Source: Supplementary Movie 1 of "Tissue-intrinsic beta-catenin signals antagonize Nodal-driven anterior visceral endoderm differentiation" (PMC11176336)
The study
The authors use mouse embryonic stem cells carrying a doxycycline-inducible GATA4-mCherry transgene. A short doxycycline pulse turns one culture into a mixture of two cell types: epiblast (Epi) cells and primitive endoderm (PrE) cells, the precursors of the visceral endoderm. They use these cells to study how the two lineages influence each other without other embryonic tissues.

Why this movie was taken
It is part of the basic description of the culture system. Cells were induced for 8 h, kept 16 h in N2B27 medium without doxycycline, then re-seeded as a mixture in N2B27 on gelatin-coated, low-adhesion dishes (stated density 30,000 cells/cm²) and left 1–2 h to attach before filming. Single panel, greyscale transmitted light on a widefield microscope (20× air objective), stitched from tiles, so faint tile edges may show. No fluorescent marker is shown, so Epi and PrE cells are not told apart by colour. Two images per hour; the printed clock runs from 0.0 to 95.5 h. Scale bar 200 µm.

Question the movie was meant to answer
What do the mixed cells do over about four days after re-seeding on this substrate, and how does their arrangement change, if at all?

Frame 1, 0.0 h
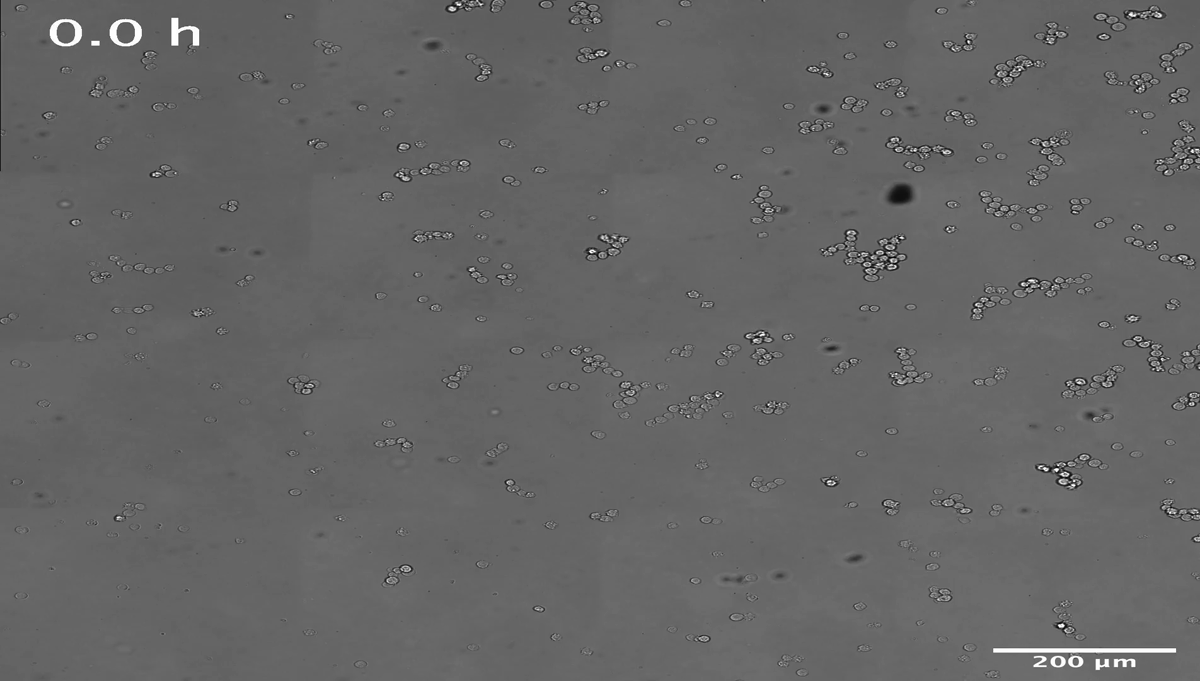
The culture holds the two lineages of the late blastocyst's inner cell mass, made from one stem cell line. In comparable GATA4-mCherry cultures, local FGF4 exchange rather than pulse strength mainly sets the proportions: an 8 h pulse gives about 57% PrE-like cells at 40 h, and GATA6 and NANOG already exclude each other 16 h after the pulse (PMC8602943). These cells therefore probably start with fates largely chosen but positions scrambled by re-seeding. In embryos and related cultures, PrE cells lay down laminin-rich basement membrane and send signals back that influence Epi survival and polarity. N2B27 supplies no serum, LIF or inhibitors, so the cells depend largely on signals they make themselves. The weakly adhesive dish tests whether they will spread on gelatin or favour cadherin-based contacts with each other, and whether any order emerges from the mixture.

At present the cells have settled but barely engaged the substrate: nearly all are round, with no visible lamellae. They lie as singles, pairs, short chains and loose clusters, seeded more densely toward one side of the field. Neighbours touch but keep separate, beaded outlines, so adhesion has not yet pulled them into compact aggregates; the chains could reflect early sticking or incomplete dissociation. Some cells have ragged, knobbly edges, probably blebbing from dissociation stress or early death. Without a lineage marker, shape alone does not tell Epi from PrE.

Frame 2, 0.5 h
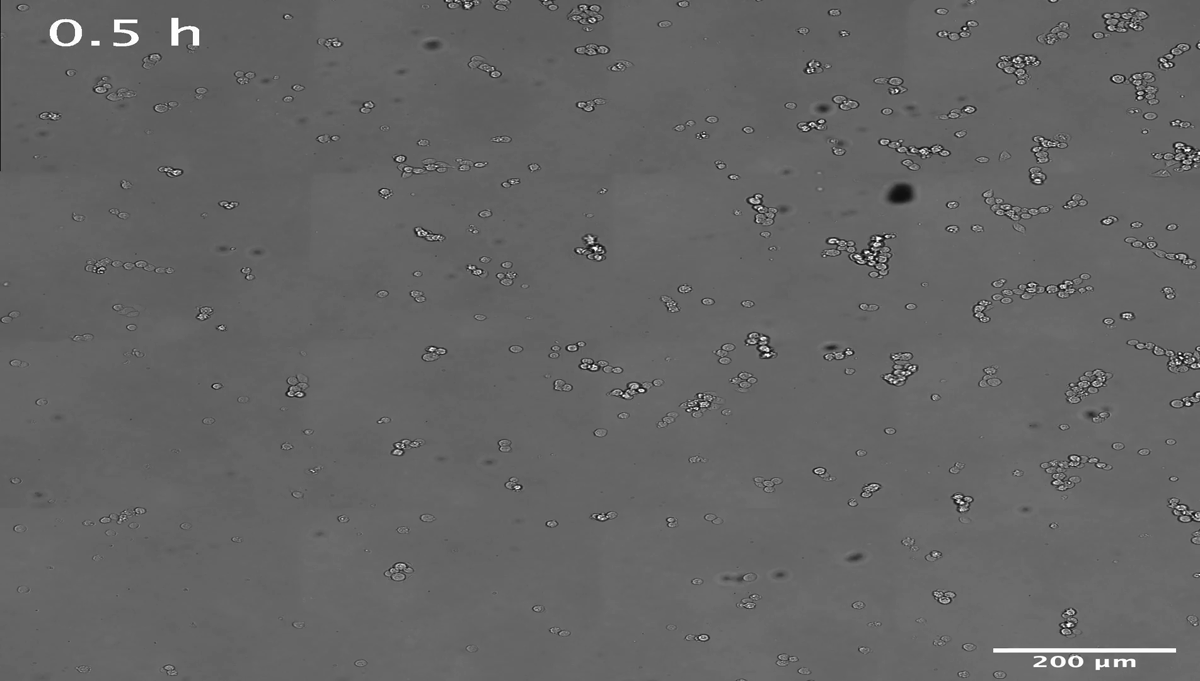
Two adhesive programmes are now starting side by side: most cells gather onto one another, while a few begin to grip the gelatin. Within half an hour, several branched or open clusters have folded into shorter, thicker clumps, and some loose pairs and triplets have bunched up. Shrinking chains with no obvious gain in cells suggest that neighbours are pulling on new contacts, probably through E-cadherin and cortical actomyosin. Because these cells are weakly anchored, drift and chance collisions could also bring some together. Compaction is only beginning, since individual outlines remain distinct and several long chains are still extended.

In the dense region, and in places in the sparse one, a few cells alone or beside clusters have become flat, pointed or triangular, the first clear spreading and probably integrin-based. PrE cells are often more migratory and matrix-adherent than Epi cells, so these may be PrE, but without a lineage marker that is a guess. No sorting of the lineages can be read yet.

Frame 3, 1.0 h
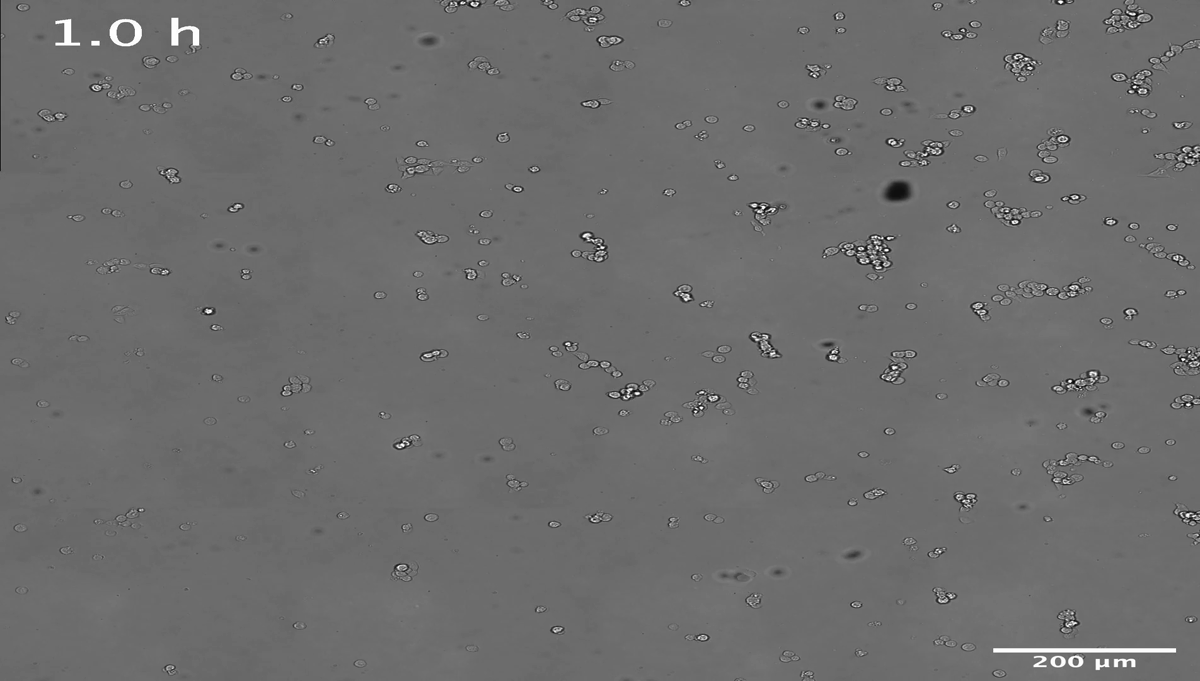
Attachment to the gelatin is gaining ground while cell-cell contacts keep tightening, and the two now compete within single groups. In one chain, cells that were only slightly pointed have put out thin, angular lamellae along its edges, so integrin-based adhesion is probably maturing beside cadherin contacts. Another beaded chain has partly collapsed: some cells bunch at one end, a compact pair sits at the other, and thin, flat cells lie between them. This fits contact-driven contraction pulling against substrate anchorage. A small cluster nearby has flattened and its cells now share straighter borders, while a few short rows have folded into tight clumps; many chains and singles are unchanged.

One ragged pair has become a single dense, refractile body, perhaps by stacking, detaching or dying. Flat cells occur in both the dense and the sparse region, so spreading does not depend simply on local density. Which lineage spreads remains unknown.

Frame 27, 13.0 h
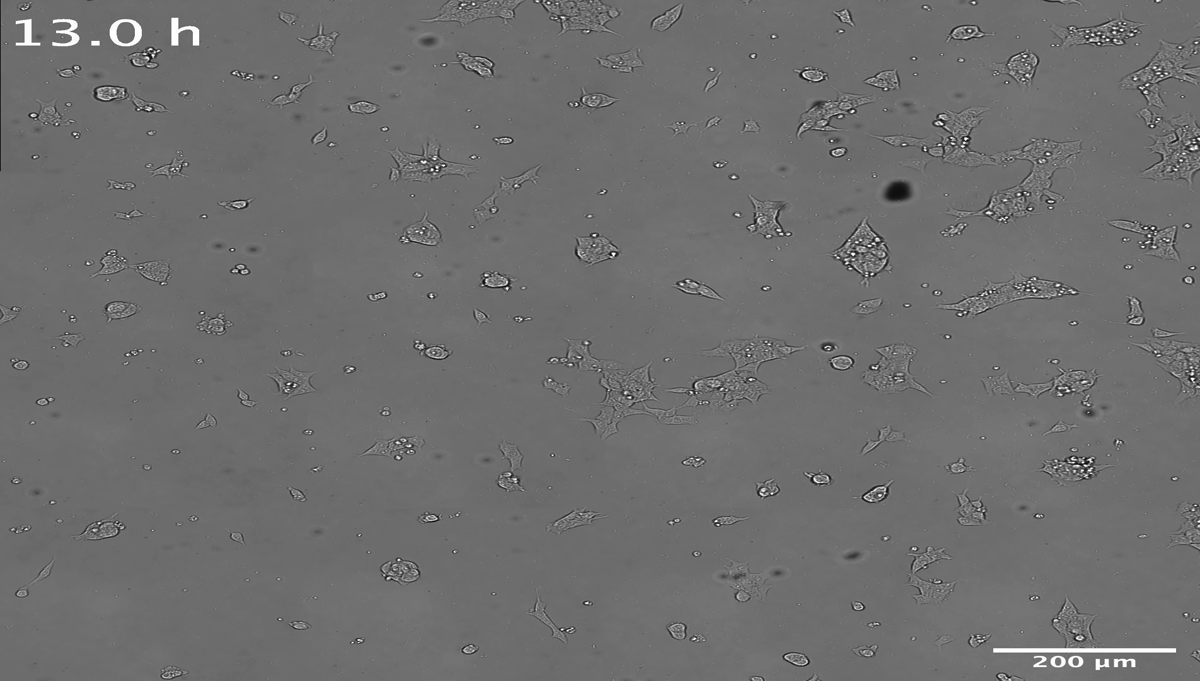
Substrate adhesion has won the first phase, but without dissolving cell-cell contacts: the clusters have become flat, cohesive colonies. Rounded cells put out lamellae by about 3 h, and most large clusters were flattening by 5-7 h, probably as integrin adhesions matured on gelatin and any matrix the cells laid down. Neighbouring colonies then touched through stretched cells and fused; on the dense side, several clusters now form one branched sheet, and a beaded chain has become a continuous band.

From about 9 h tension becomes more evident. One large spread colony draws in to a taut, pointed shape with smooth edges, as expected if actomyosin pulls across joined cells against a few anchor points. In the sparse region, some groups stay small and rounded while other cells are spindly; this could reflect lineage or local density. Small bright bodies on and around colonies are probably dying cells and fragments, plausible in N2B27. My early emphasis on clumping over gripping described only a brief phase. Lineage sorting remains unreadable.

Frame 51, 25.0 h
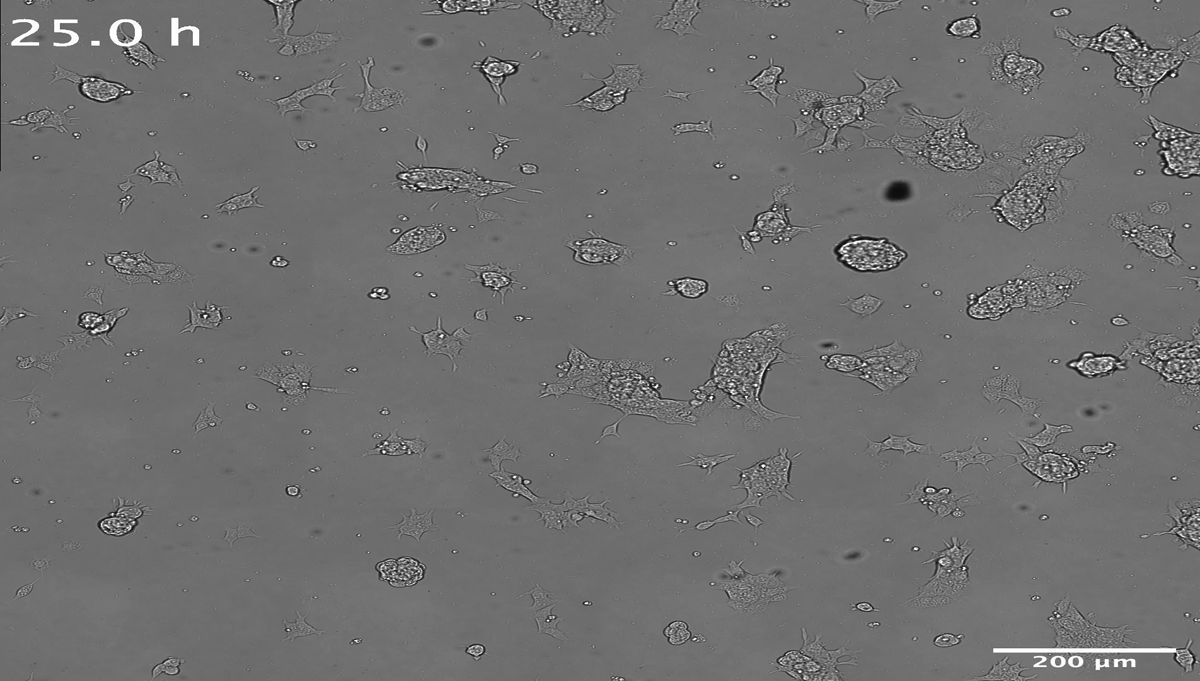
Cell-cell cohesion is now overtaking substrate adhesion in many colonies, which change from flat sheets into thick, three-dimensional aggregates. The taut, pointed colony loses its anchoring tips by 15 h, rounds up, and by 19-25 h is a dense, refractile mound. Its quick rounding fits actomyosin contraction after the anchors give way, whereas the slower thickening probably includes cell division on a limited footprint. The switch is not synchronous: another flat cluster becomes a compact ball only between 21 and 23 h. The two large central colonies have switched only in part: the left-hand one holds a dense lobe within a flat sheet, and the right-hand one heaps up from about 22 h but still stands on flat margins and pointed feet.

Single colonies also become uneven. The long band bunches at one end from about 15 h, then holds a dense lobe there with flatter cells at the other end, and the branched sheet gathers into clumps fringed by thin cells. This could be early sorting, with cohesive Epi cells in the mounds and matrix-adherent PrE cells in the fringe, but uneven tension within one lineage would look similar. The victory I gave substrate adhesion was temporary for these colonies.

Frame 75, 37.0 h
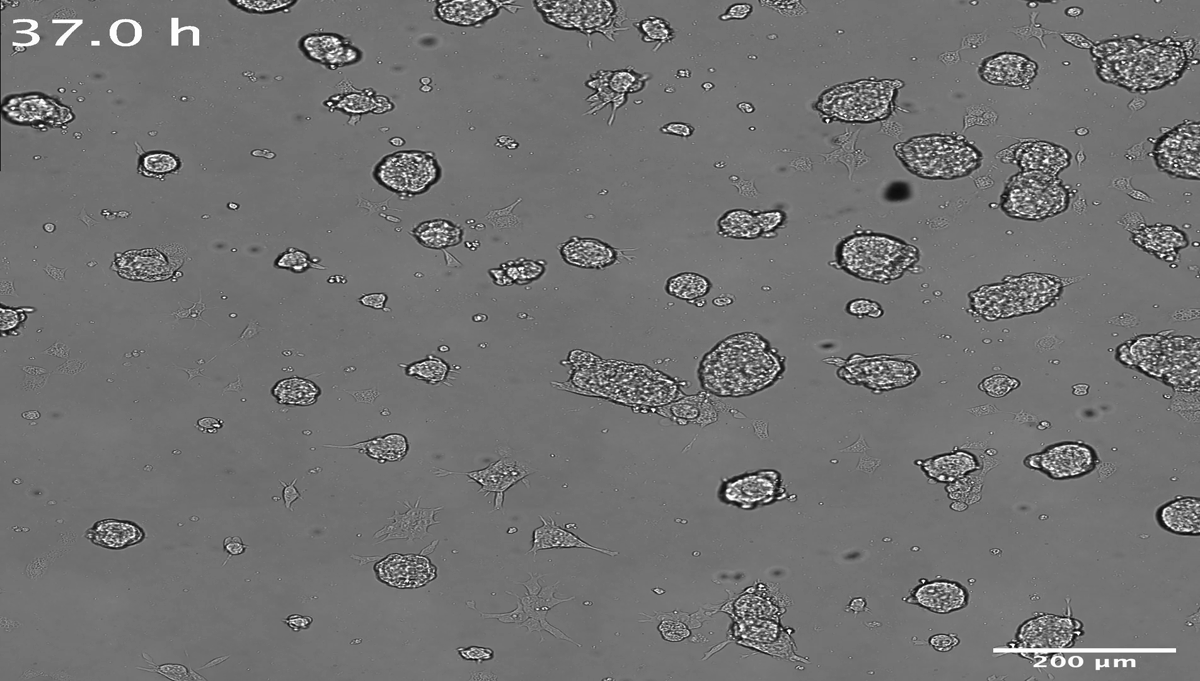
Cohesion now dominates across the culture: most spread colonies have become thick, smooth-edged aggregates, though at different times. One flat, pointed colony narrows by 29-31 h, then becomes a compact ball by 33 h, a fast step that fits actomyosin contraction after its anchors give way. The right-hand central colony, already heaped at 25 h, draws in its margins and by 28-29 h pulls off its last long foot, leaving a flat cell behind on the gelatin; by 35 h it is oval. That cell shows that some cells hold the substrate more firmly than the mass they leave, which may be a PrE trait. Its left-hand neighbour is thicker but still elongated and anchored. Mounds that were already compact also enlarge, probably through division and some recruitment. Most keep their positions, so they are probably still tethered.

The long band draws its thin end in and is evenly thick by about 33 h, but stays nearly twice as long as wide; a half-flat colony thickens throughout. Their earlier unevenness therefore fits staggered contraction, though sorting hidden inside them is not excluded. Aggregates touching on the dense side keep a narrow neck, so fusion is incomplete. Thin, flat cells persist between aggregates; they may be PrE, but no distinct outer layer can yet be read.

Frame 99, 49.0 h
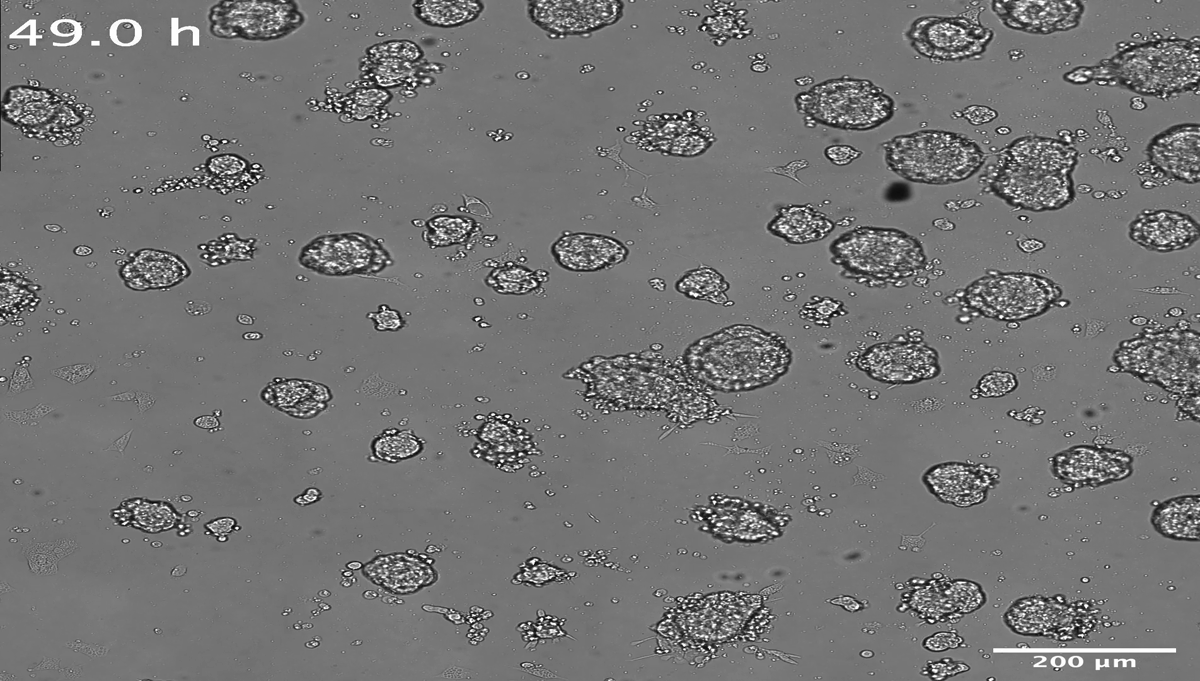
Aggregates on the dense side keep growing and joining while many cells are shed, so cohesion now runs alongside heavy cell loss. From about 41-43 h, round refractile bodies build up around most aggregates. Small and late-compacting groups suffer most: several spread colonies draw in and become ragged, grape-like clusters. This is probably apoptosis and extrusion, perhaps from limited survival signals in N2B27 or loss of anchorage; selective loss of one lineage is possible but unreadable here. Large aggregates still enlarge, so division and recruitment probably exceed loss there.

The necked pair broadens its junction until both lobes share one outline, though a notch still marks the join, whereas the two large central aggregates touch from about 43 h without fusing. One compact ball travels roughly 150 µm from 38 to 49 h, with thin cells extending from its edge, so weak tethering and crawling margin cells may let whole aggregates move. By 47-49 h, a few large aggregates, including the right-hand central one, show a rim distinct from the interior. This is the first hint of an outer layer, possibly PrE around Epi, though edge optics or a polarised single-lineage epithelium could look similar.

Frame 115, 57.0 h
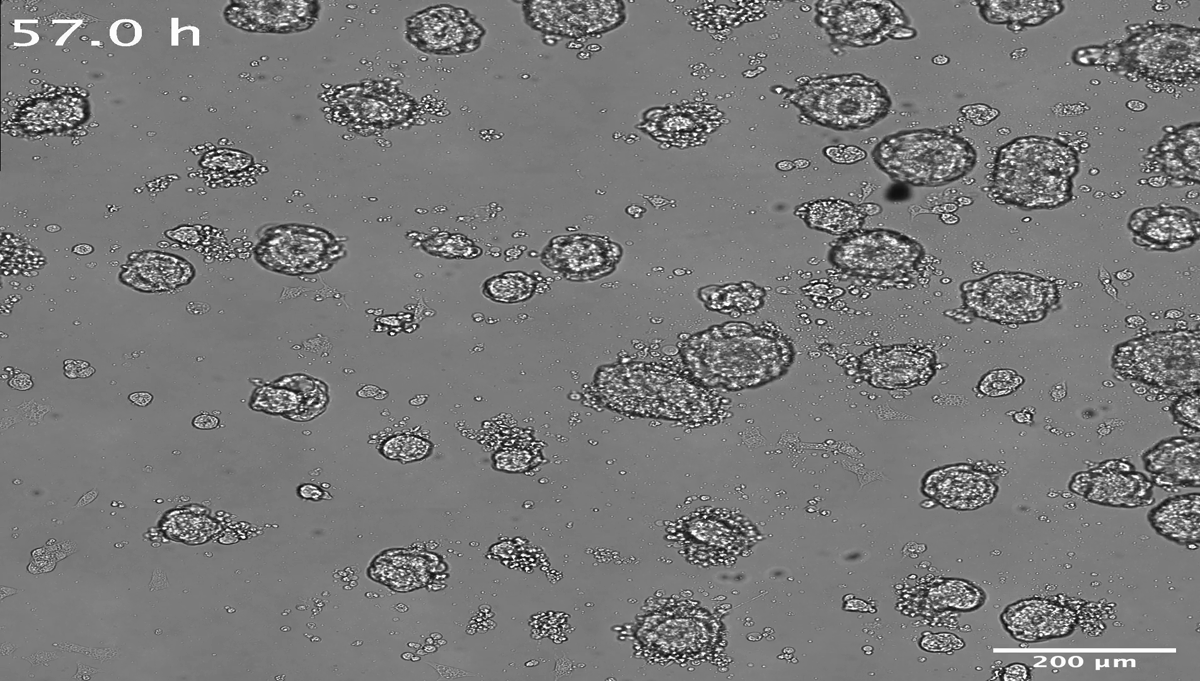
Late anchors are now giving way, and larger aggregates begin to look internally organised. The left-hand central colony, the last big one still anchored, draws in its final tips by about 53 h and becomes a compact, still elongated body fringed with shed cells. It presses against its rounded neighbour with a visible boundary, so hours of contact alone do not ensure fusion. A ragged cluster likewise touches a large aggregate from about 51.5 h but is separate again by 57 h, having resolved into a small compact body and loose debris. By contrast, a shedding pair merges into one round aggregate. Dying cells may therefore be left outside while viable cells compact, though differences in surface identity could also limit fusion.

Rims are clearer, and several large aggregates now show a small central focus. This could be Epi cells polarising around an early lumen, helped by PrE-derived laminin. A dense or dying core could look similar, although blocking apoptosis does not stop lumen formation in related PrE/Epi cultures (PMC9534490). From about 51 h, one smaller aggregate grows a paler crescent around a denser mass, perhaps a separating outer layer or swelling lobe; lineage remains unreadable.

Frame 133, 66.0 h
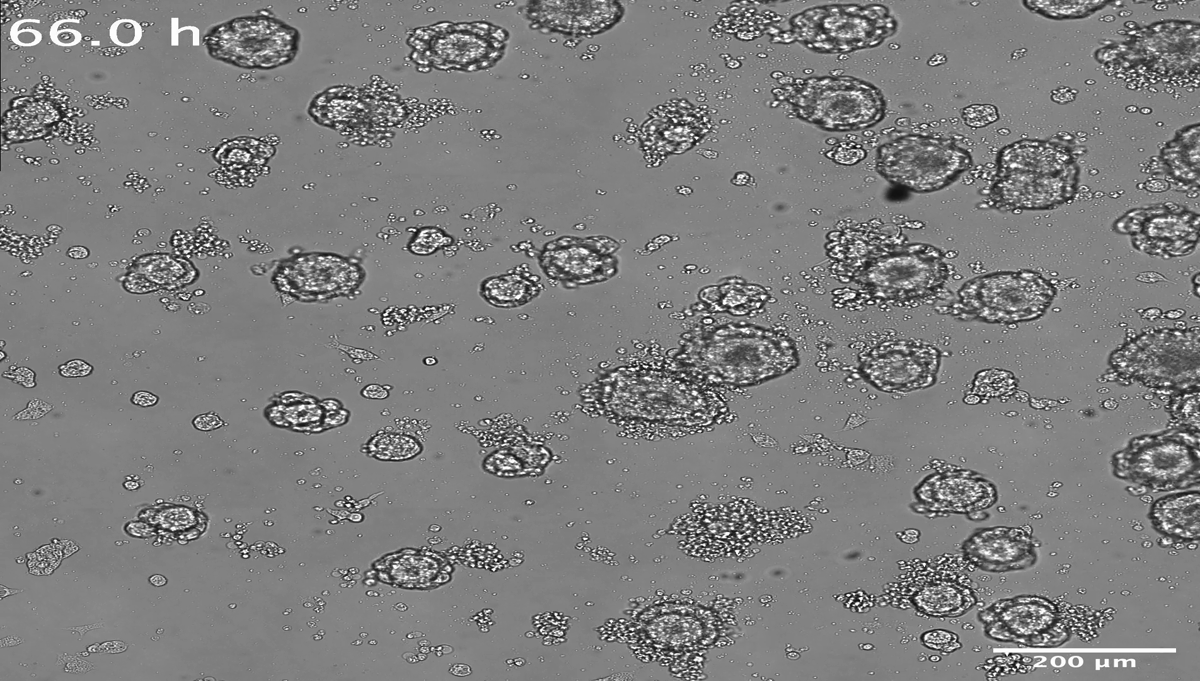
The aggregates now follow diverging fates: many larger ones gain a clearer concentric organisation, while weaker ones break down. An aggregate at the lower centre, already shedding at 57 h, loses its compact core by about 60 h and remains a heap of round cells. The small aggregate beside a large one becomes grape-like after about 63 h, while its neighbour stays intact. This fits widespread apoptosis and lost cadherin adhesion, and shows that touching a healthy aggregate does not guarantee rescue.

In several survivors, including the left-hand central one, a rim now surrounds an inner mass, some with a central focus. This strengthens the case for a persistent outer layer, perhaps PrE around polarised Epi, though optics or a dying core remain possible.

One aggregate leaves its neighbours and travels roughly 160 µm, about 130 µm of it by 63 h, probably through weak attachment plus crawling surface cells or drift. A thin-walled cap on it disappears between 62 and 63 h, so some caps are transient lobes or effects of turning. The earlier pale crescent behaves differently: it breaks up into bulging, rounded lobes that by 66 h lie on several sides of a dense core with its own focus. That fits outer cells moving round an inner mass, although turning could contribute.

